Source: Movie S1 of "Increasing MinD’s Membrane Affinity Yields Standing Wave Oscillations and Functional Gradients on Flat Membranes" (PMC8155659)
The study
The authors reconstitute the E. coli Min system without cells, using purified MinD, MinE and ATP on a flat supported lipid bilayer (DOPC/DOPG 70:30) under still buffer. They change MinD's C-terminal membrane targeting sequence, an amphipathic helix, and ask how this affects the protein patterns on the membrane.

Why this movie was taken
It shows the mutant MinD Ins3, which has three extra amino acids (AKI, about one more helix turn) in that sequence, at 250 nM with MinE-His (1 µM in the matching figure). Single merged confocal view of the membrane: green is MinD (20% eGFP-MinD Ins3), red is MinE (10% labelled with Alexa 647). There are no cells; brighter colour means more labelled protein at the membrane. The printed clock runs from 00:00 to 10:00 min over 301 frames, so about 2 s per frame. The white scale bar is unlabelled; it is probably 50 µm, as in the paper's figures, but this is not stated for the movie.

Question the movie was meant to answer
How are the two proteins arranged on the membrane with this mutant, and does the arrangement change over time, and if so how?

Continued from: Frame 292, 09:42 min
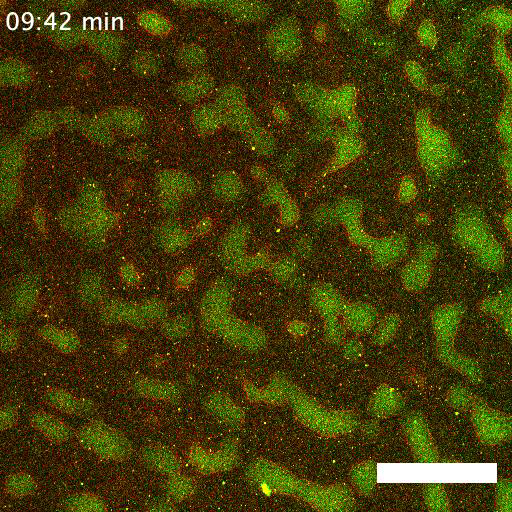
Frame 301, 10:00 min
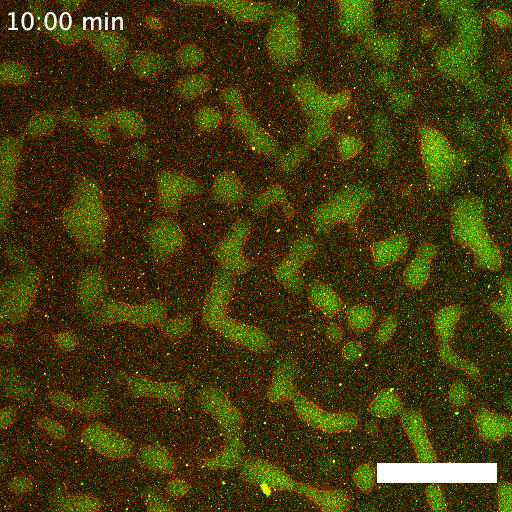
MinD is finishing its tenth handover and already being broken up again. MinE cleared most small old islands by about 09:54, while its rims sharpened around newer domains. At right of centre the lobed cluster has split into separate MinE-rimmed islands.

At the upper right, MinE opened a ring-shaped gap between the diagonal rod and the domain above by 09:48 to 09:52. The rod lost its tail and became a shrinking island, while the upper domain spread downward from its diffuse side. Just below, a curved band was cut at its MinE-edged neck by 10:00, its upper part still spreading. From about 09:52, faint, separate MinD patches also rose in the neighbouring gap, so both growth modes continue.

Ten handovers came 54 to 64 s apart, giving a steady full cycle near 2 min. The alternation never settled, but separate MinD domains roughly doubled in number, from 37 to 72, as long bands became short rods and patches. MinD signal also fell on the left half of the field yet held on the right, while fragmentation occurred on both, so loss of MinD signal alone does not explain it; whether that fall reflects less bound MinD or a tilt in focus cannot be told. Without wild-type MinD here, linking this behaviour to the longer helix remains an inference.

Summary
MinD-ATP binds the bilayer and probably recruits more MinD, while MinE joins it and drives ATP hydrolysis and release. At 00:00 MinD filled long winding bands rimmed by MinE. By 00:38 most bands had eroded inward, broken at their necks and vanished, while faint, rimless MinD domains rose and fused in the former gaps. By 01:24 the pattern had switched back, and at 02:02 many bands lay close to their 00:00 positions. MinE rose and fell about 10 s after MinD, and its haze faded before MinD rebound, consistent with lingering MinE delaying recovery, as described for wild-type MinE (PMC6803595). Ten handovers, 54 to 64 s apart, gave a steady full cycle near 2 min. Regions kept their own timing: the lower left led by about 20 s early and 8 s late, while the upper right lagged by 10 to 28 s. MinE also opened holes inside some broad domains, and some domains shifted by growing from a diffuse side while a MinE-rimmed side eroded. By 10:00 the long bands had largely become rods and patches, still turning over.

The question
The movie answers this clearly for arrangement and dynamics. MinD occupies bands or islands. MinE is present throughout them but peaks in thin rims along their borders, and remains as haze where MinD has just left. The arrangement changes continually: MinD-rich and MinD-poor regions exchange places, so the pattern is mainly a standing wave with local sideways shifts. Compare 00:00 with 00:38 for the first exchange, then 01:24 and 02:02 for the return; 04:10 shows dying islands beside rising domains, and 10:00 shows that turnover persists. The movie only partly explains why, because it has no wild-type MinD. In a companion movie of the same mutant with MinE-His, stationary MinE-rimmed MinD domains coexist with changing patterns, so the alternation is not the only outcome. In lipid-covered droplets, more MinE relative to MinD, stronger MinE inhibition and faster MinD release favoured standing over travelling waves (PMC9177070), so tighter MinD anchoring is not the only possible reason.

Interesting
1. The bands fragmented while the cycle length stayed steady: separate domains rose from 37 to 72. MinD signal fell on the left half but held on the right, yet both halves fragmented, so loss of MinD signal alone is an unlikely cause. Small errors at each handover, or ATP or MinE changes, could contribute. The trend is clear here, the cause unknown. Record longer with ATP regeneration, keep focus locked, and compare several fields and starting states.

2. After MinE faded, gaps stayed low in both proteins before MinD returned. MinD-poor phases lasted about 75 s and MinD-rich ones about 55 s, much the same at the upper right as elsewhere, so that region runs late rather than being specially blocked. Roughly one wait in ten ran to about 3 min, as if a turn were skipped or very weak. A second slow step, such as MinD recharging, supply or cooperative build-up, may act alongside MinE inhibition. I am confident in the dark interval, less in its cause: weak MinE could be undetected. Vary MinD concentration, stir or flow the buffer, and track single molecules.

3. MinE removed some broad domains from within (01:44 to 02:02, upper left; 02:24 to 02:38, upper right). A hole reopened at nearly the upper-left site at 03:30, in a spot MinD had filled only weakly. Other holes were spots left unfilled as domains closed around them. Local MinE build-up may trigger release; weak filling or a membrane defect are alternatives. I am confident of the holes, unsure of the cause. Measure MinE/MinD ratios before opening, test whether sites recur over more cycles, and use MinE variants with weakened membrane binding.

